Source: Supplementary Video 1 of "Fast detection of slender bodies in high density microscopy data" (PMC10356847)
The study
The authors develop a deep learning method that takes short video clips and outputs the centerlines of slender, moving, possibly overlapping bodies, then links these from frame to frame into tracks. The network is trained only on simulated worms and applied to real videos of swimming Caenorhabditis elegans at various densities.

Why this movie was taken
It is the full-field tracking example (original video 2736 x 2192 pixels, shown here reduced to 1200 x 961). A single panel shows a wide-field greyscale view of a crowded plate of swimming worms under roughly uniform illumination, with the dark plate rim at the edges. No fluorescent marker is used. The thin coloured curves are computer overlays, most likely the predicted centerline of each worm; colours probably only separate neighbouring identities, and the few colours repeat across many worms. Strain and treatment are not stated. No clock or scale bar is printed and the frame interval is not stated for this file; in the original pixels a worm is about 2 px (about 50 µm) wide.

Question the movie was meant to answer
How does the method perform when detecting and following individual worms across a whole crowded plate over time?

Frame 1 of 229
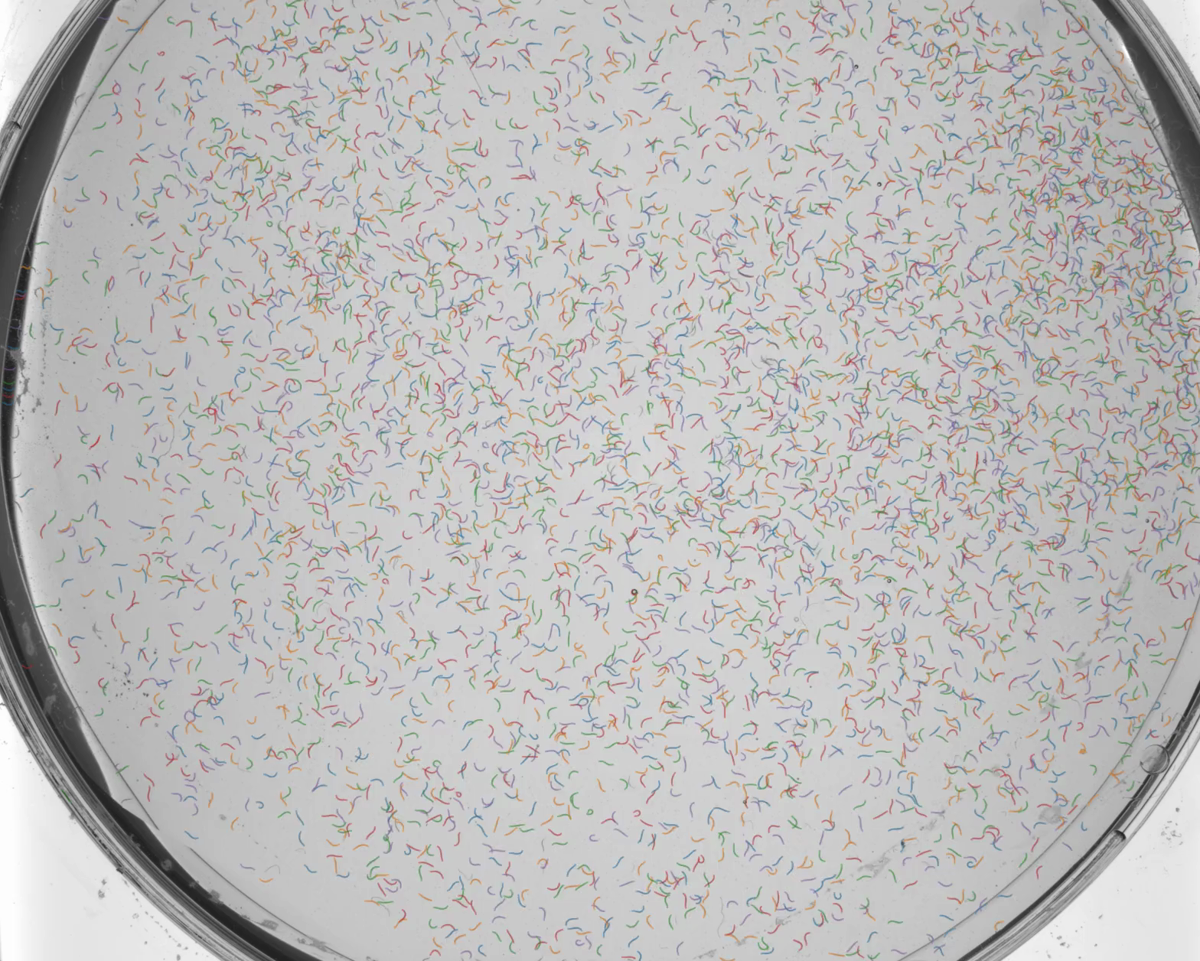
The system is a population of *C. elegans*, thousands of worms swimming in a shallow dish of liquid. Each worm bends by contracting body-wall muscle on one side while relaxing the other. From other work, cholinergic motor neurons excite the contracting side and GABAergic ones inhibit the opposite side, while stretch feedback passes the bend from head to tail. In water, where drag is low, the wave is long and fast, about two cycles per second in healthy adults, so a swimmer typically passes through C shapes, whereas a crawler holds a tighter S. The movie asks whether each animal can be followed through these bends and through crossings with its neighbours.

At the start, most worms hold a C or shallow S, some are nearly straight, and a few are curled almost into rings, as expected if the animals are swimming out of phase with one another. These postures are read largely from the predicted centerlines, and one frame cannot show movement. The worms point in all directions, with no obvious shared heading. They are crowded and often overlapping through the middle and toward one side of the dish, but sparse near the opposite rim. Uneven dispensing, fluid flow or attraction could each explain that; this frame cannot distinguish them.

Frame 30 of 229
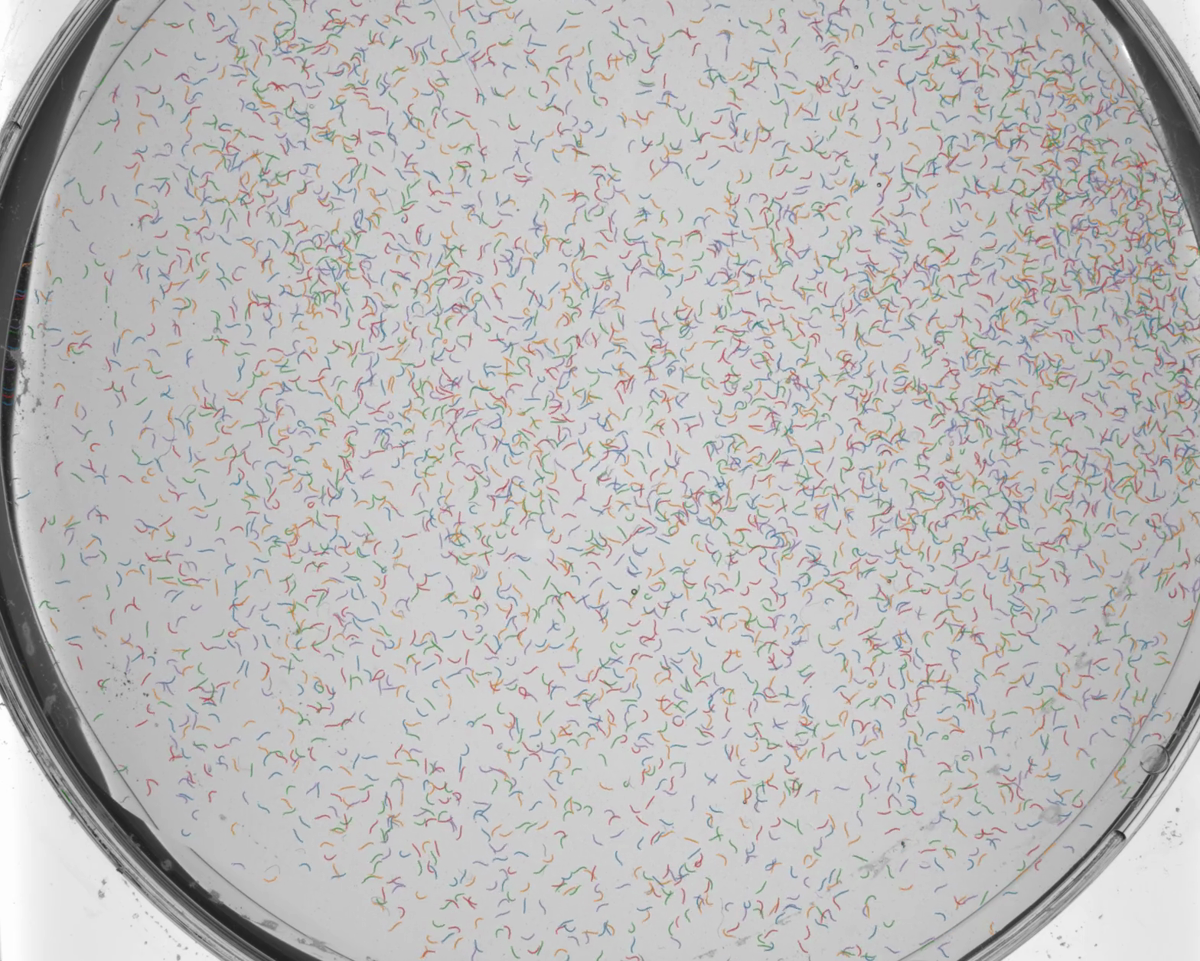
The worms are actively swimming but barely changing where the population sits. Each body passes from a C through a shallow S to the opposite C and back, and a typical worm completes a cycle in about 10 frames. If these are healthy adults beating near two cycles per second, a frame would be about a twentieth of a second; with no clock, that conversion is a guess. Neighbours reach their deepest bends at different moments, so each probably runs its own motor rhythm, with no sign of a shared beat.

The dense crowd near one side of the rim and the sparse zone opposite both persist, with no collective drift. A worm advances only about a tenth of its body length per cycle, and because headings differ, the net movement of the tracked animals is close to zero. Their strokes therefore mix neighbours locally long before they could even out density across the dish. Strong flow or rapid attraction is unlikely over this interval, though either could have shaped the starting distribution.

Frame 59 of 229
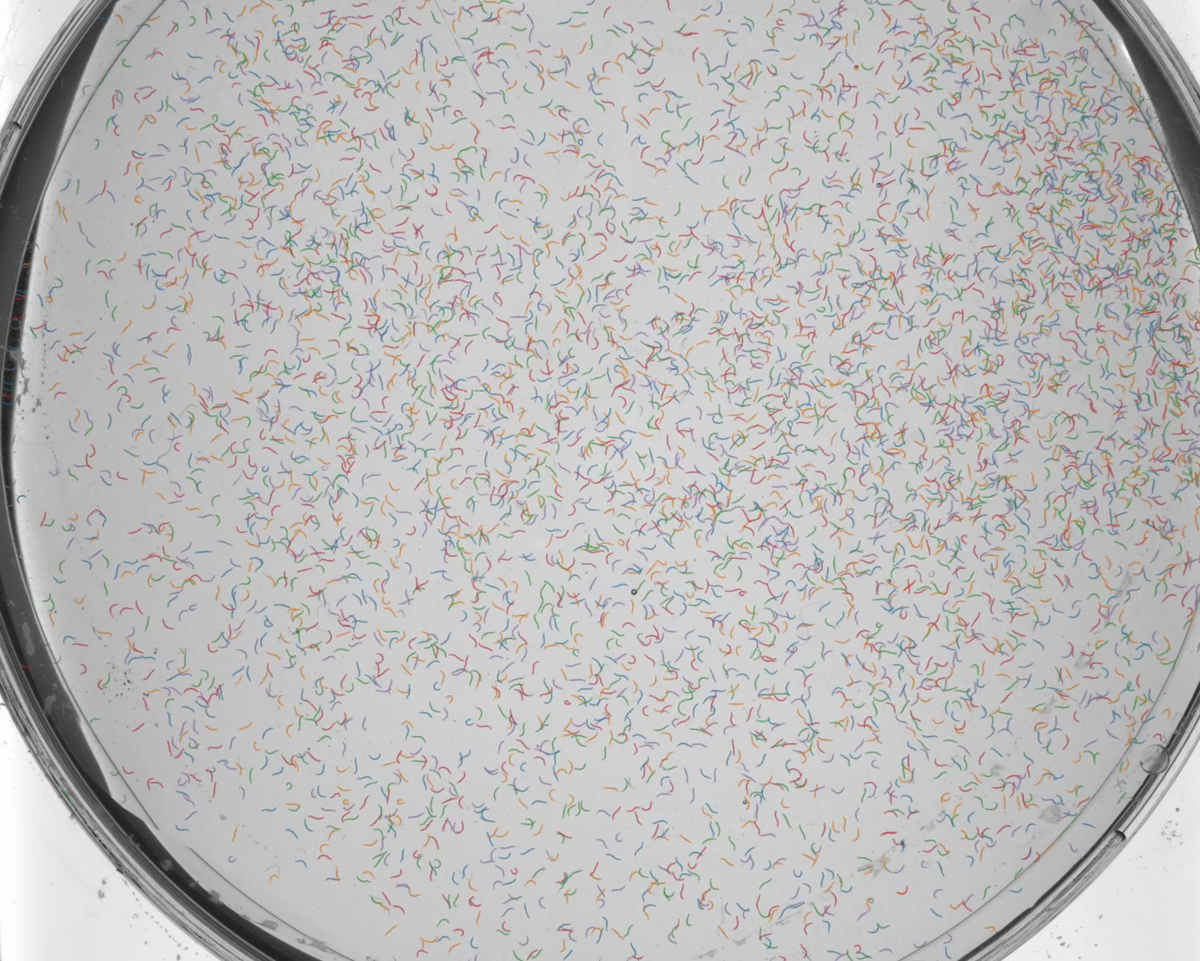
The worms keep swimming, and the population is in a steady state after about six beats. Bodies go on alternating their bends throughout the crowd at an unchanged pace, with no build-up of straight, still-looking animals. This says little about endurance: in other studies, worms in liquid alternate between swimming and rest over minutes to hours [PMC7478975], far longer than a few beats.

The dense crowd by the rim and the sparse opposite side still hold, and even within the crowd some small thin patches and overlapping groups stay roughly in place. The reason is short strokes rather than frequent turning. Worms that can be followed mostly keep their heading, and a typical one has moved only about half a body length in 45 frames. Overlaps are most frequent in the dense zone, where neighbours probably bump or slide past one another at different depths. At this slow advance a crossing can last several beats, so prolonged overlap is not in itself evidence of social aggregation, and the overlaps do not bring the crowd into a shared heading or rhythm.

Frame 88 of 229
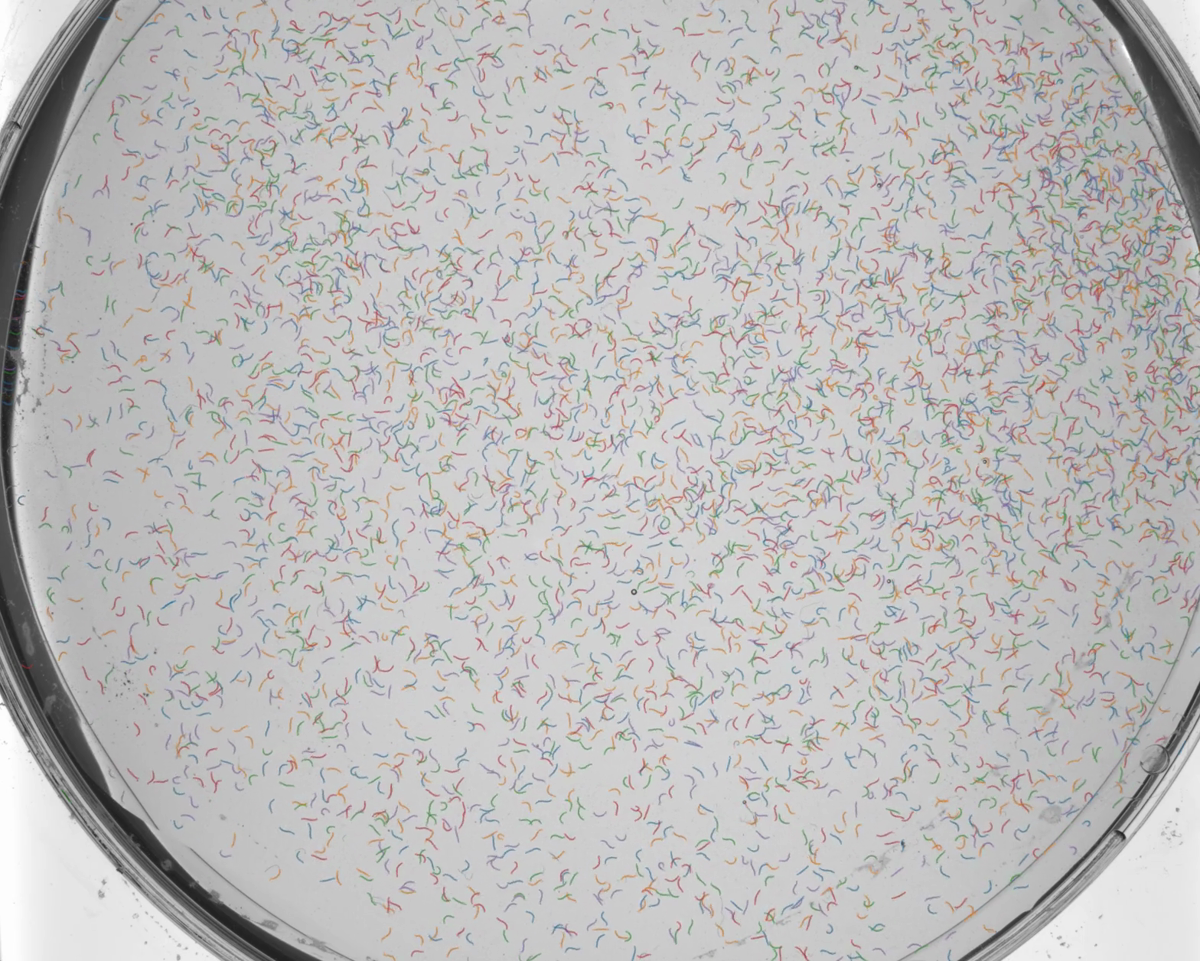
The population stays in the same active swimming state, now about nine beats into the movie: bodies keep alternating their bends at the same pace across the dish, while the crowd near one stretch of the rim and the broad thin patches within the population hold their places. The bending still redistributes bodies only locally, since the worms followed longest have moved about one body length in 90 frames, with no visible front, drift or new cluster.

The crowding also bears on its cause. In other studies, undulating nematodes tend to swim along solid surfaces, an effect explained by simple mechanics rather than by sensing (noted in PMC8439010). Here the worms are dense beside only one part of the wall and remain sparse beside others, so the wall alone does not explain the pattern. Uneven loading, earlier flow or a local attractant remain possible. At one body length per nine beats, crossing the dish would take hundreds of beats, so the crowd must largely have formed before this recording.

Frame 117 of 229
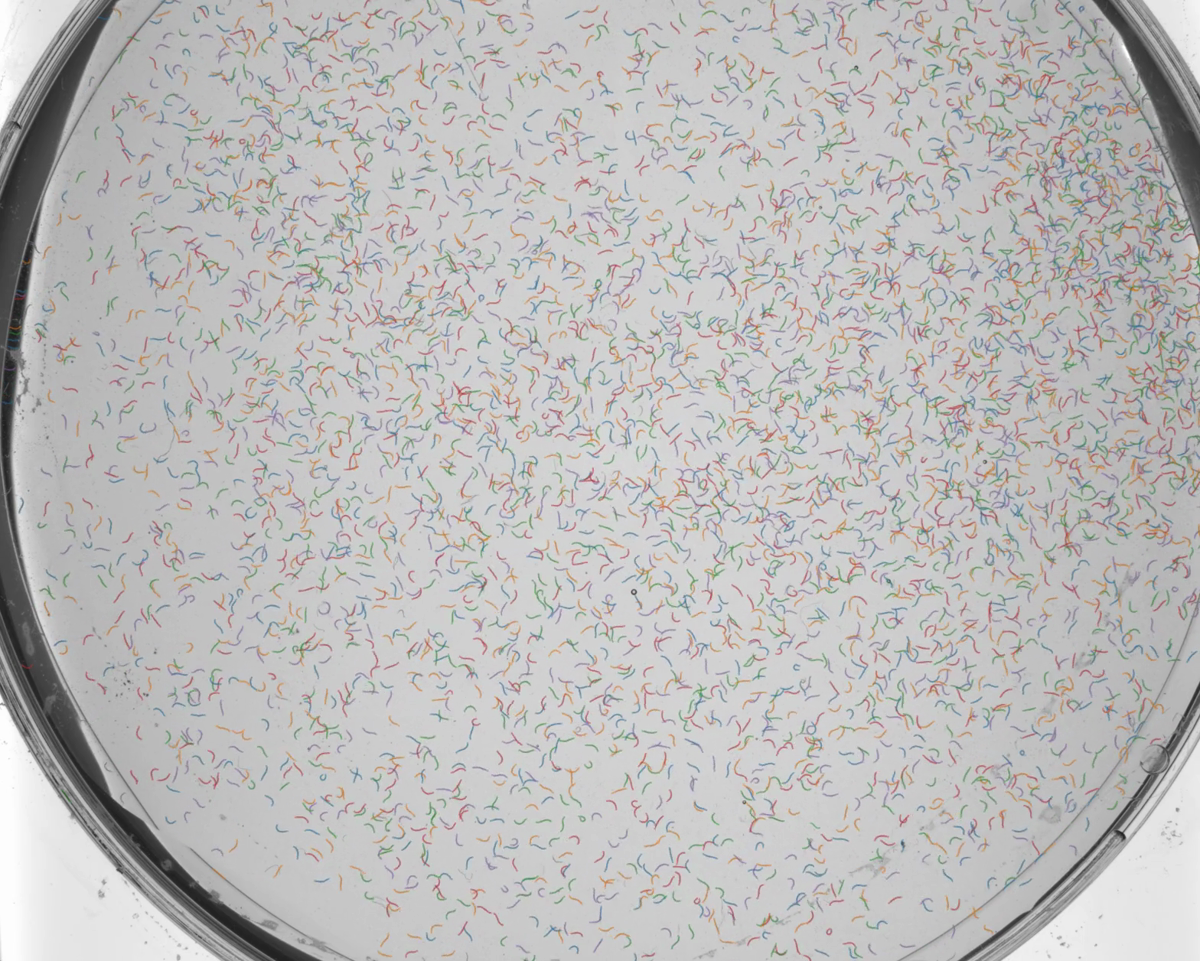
The worms keep swimming with no change in the population's state. Bodies still bend back and forth about once per 10 frames, while the dense patch by the rim and the sparse zone opposite stay put, so the bending continues to reshuffle neighbours without carrying the crowd anywhere.

The crowd also offers a test of whether worms influence each other's stroke. In other studies, closely confined *C. elegans* swimmers can synchronise their gaits, which has been explained by simple mechanics (PMC8439010); bumping between out-of-phase bodies is the likely route. Here one small stack of parallel worms inside the dense patch bends to the same side nearly together, for about two beats, before its outline changes. Elsewhere bodies at other angles surround such groups, no aligned domain spreads, and aligned neighbours about a body length apart are no more in phase than distant worms. Steric coupling is therefore a plausible cause of synchrony between touching, parallel neighbours, though worms that happened to be in phase would also pack side by side most easily. Worms free to turn or pass at different depths need not settle into a common rhythm.

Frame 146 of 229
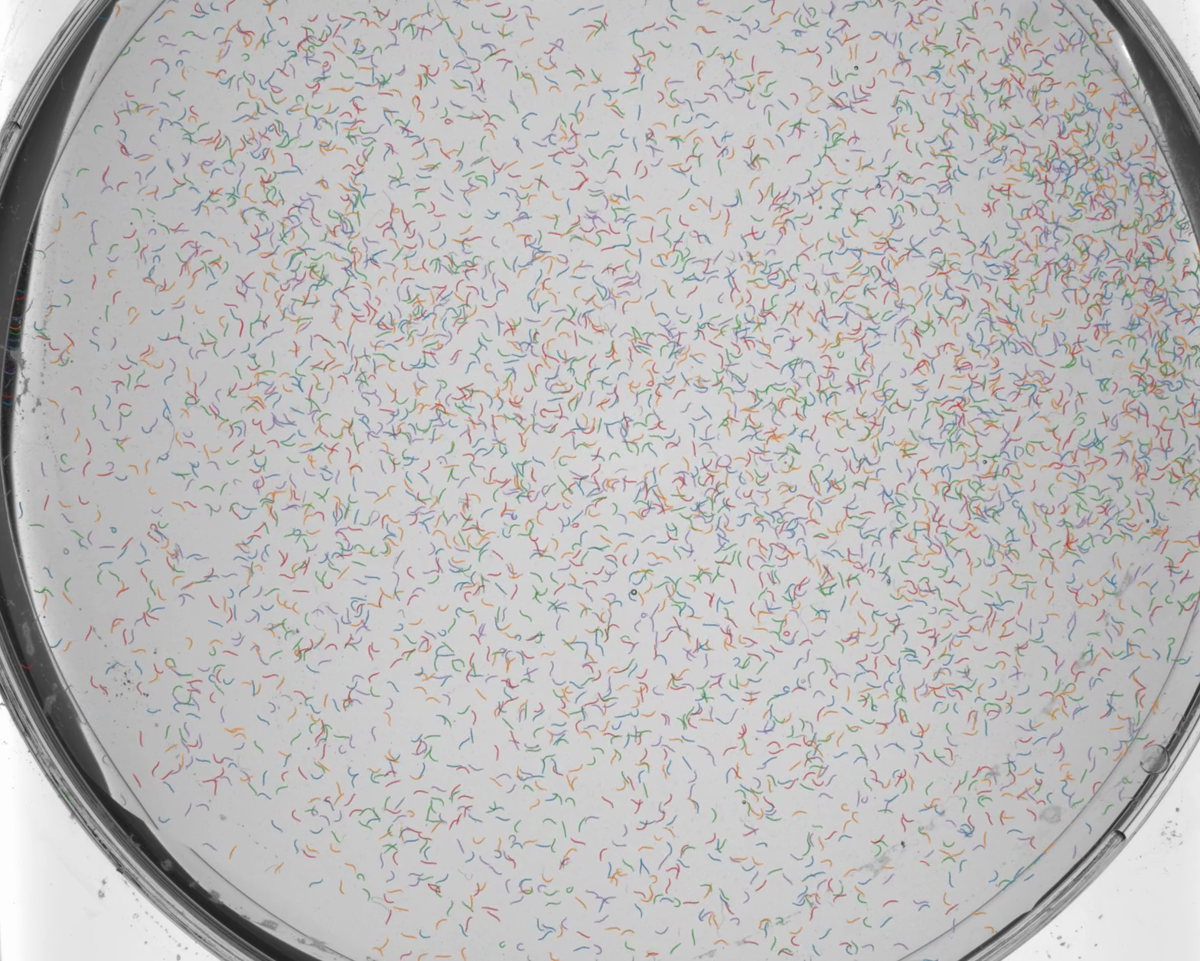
The worms remain in the same swimming state. Bodies throughout the crowd keep bending at the same pace, while the dense patch by the rim and the sparse zone opposite persist, so there is still no sign of net migration or a shared rhythm.

The similarity of the animals helps explain this uniform behaviour. Most centerlines have similar lengths, about 1 mm judging from the stated worm width, which fits young adults or adults rather than a mix with small larvae. Their beats are similar too: half of the worms that can be followed complete a cycle in roughly 9 to 11 frames. The population was therefore probably age-matched, as is common for swimming assays, though small larvae may simply go undetected and a detector trained on simulated worms could favour a typical length. Matched rates do not lock phases, and even small differences in rate let neighbours slip in and out of step. That would explain why C shapes, shallow S shapes, nearly straight bodies and a few tight curls continue to coexist.

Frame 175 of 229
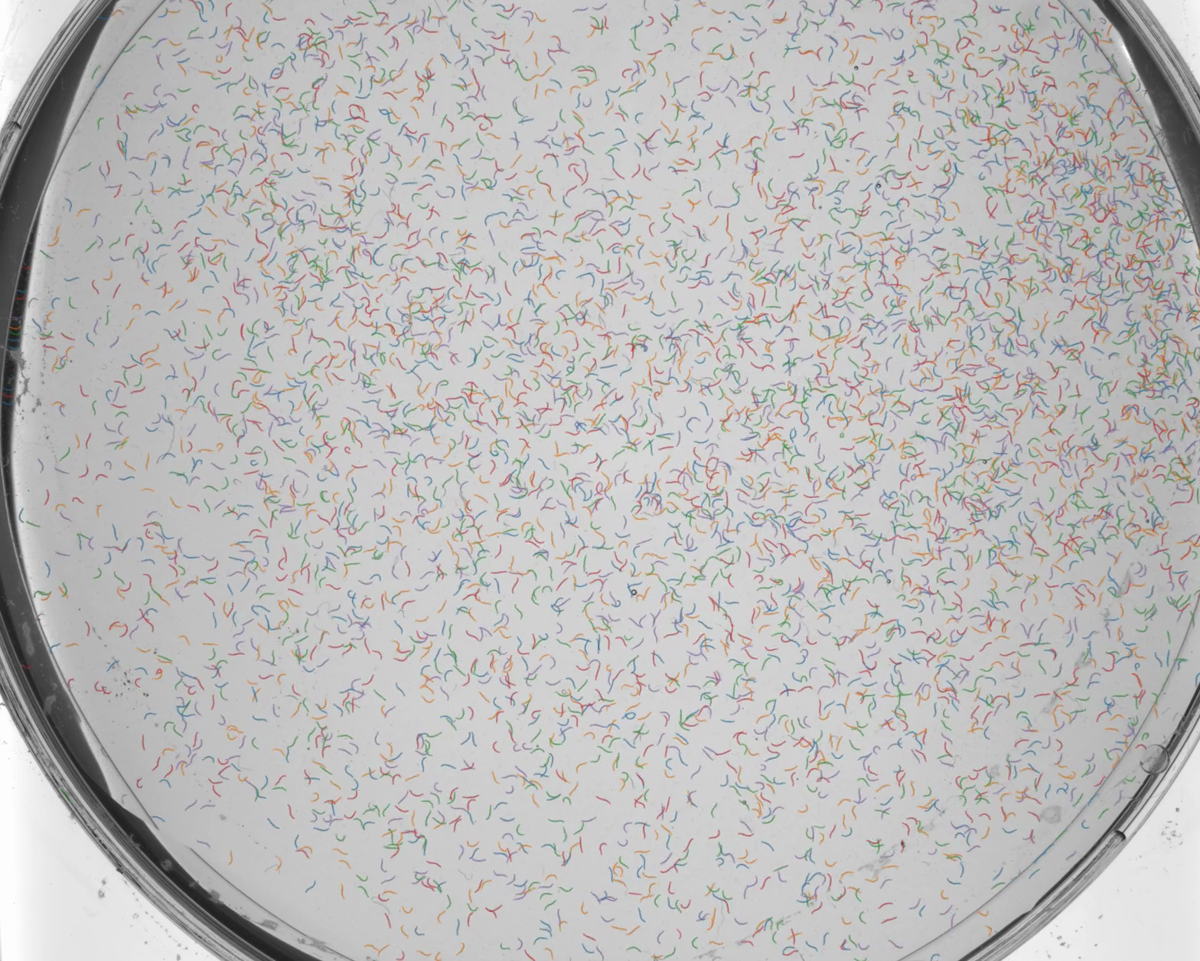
The worms keep swimming, and neither their broad distribution nor their mix of postures visibly changes. Bodies bend at the same pace as before, while the crowd by the rim and the sparse zone opposite persist.

The two zones show whether crowding alters the gait. In other studies, *C. elegans* shortens its body wave and slows its beat as the fluid grows more viscous, moving from C-shaped swimming toward S-shaped crawling; stretch feedback could be enough to produce this [PMC4277086]. Here worms that can be followed beat once per about 10 frames in both zones, with the same broad mix of C shapes, shallow S shapes and nearly straight bodies, so neighbours do not add enough sustained resistance to force that shift. Crowded worms do seem to gain slightly less ground per beat, by about a tenth, perhaps because contacts deflect them; worms hidden in the tightest overlaps cannot be measured and might differ.

Not every tight curl need be a bending worm: one small ring near the middle keeps its place and shape, so it is more likely a bubble, debris or an immobile animal.

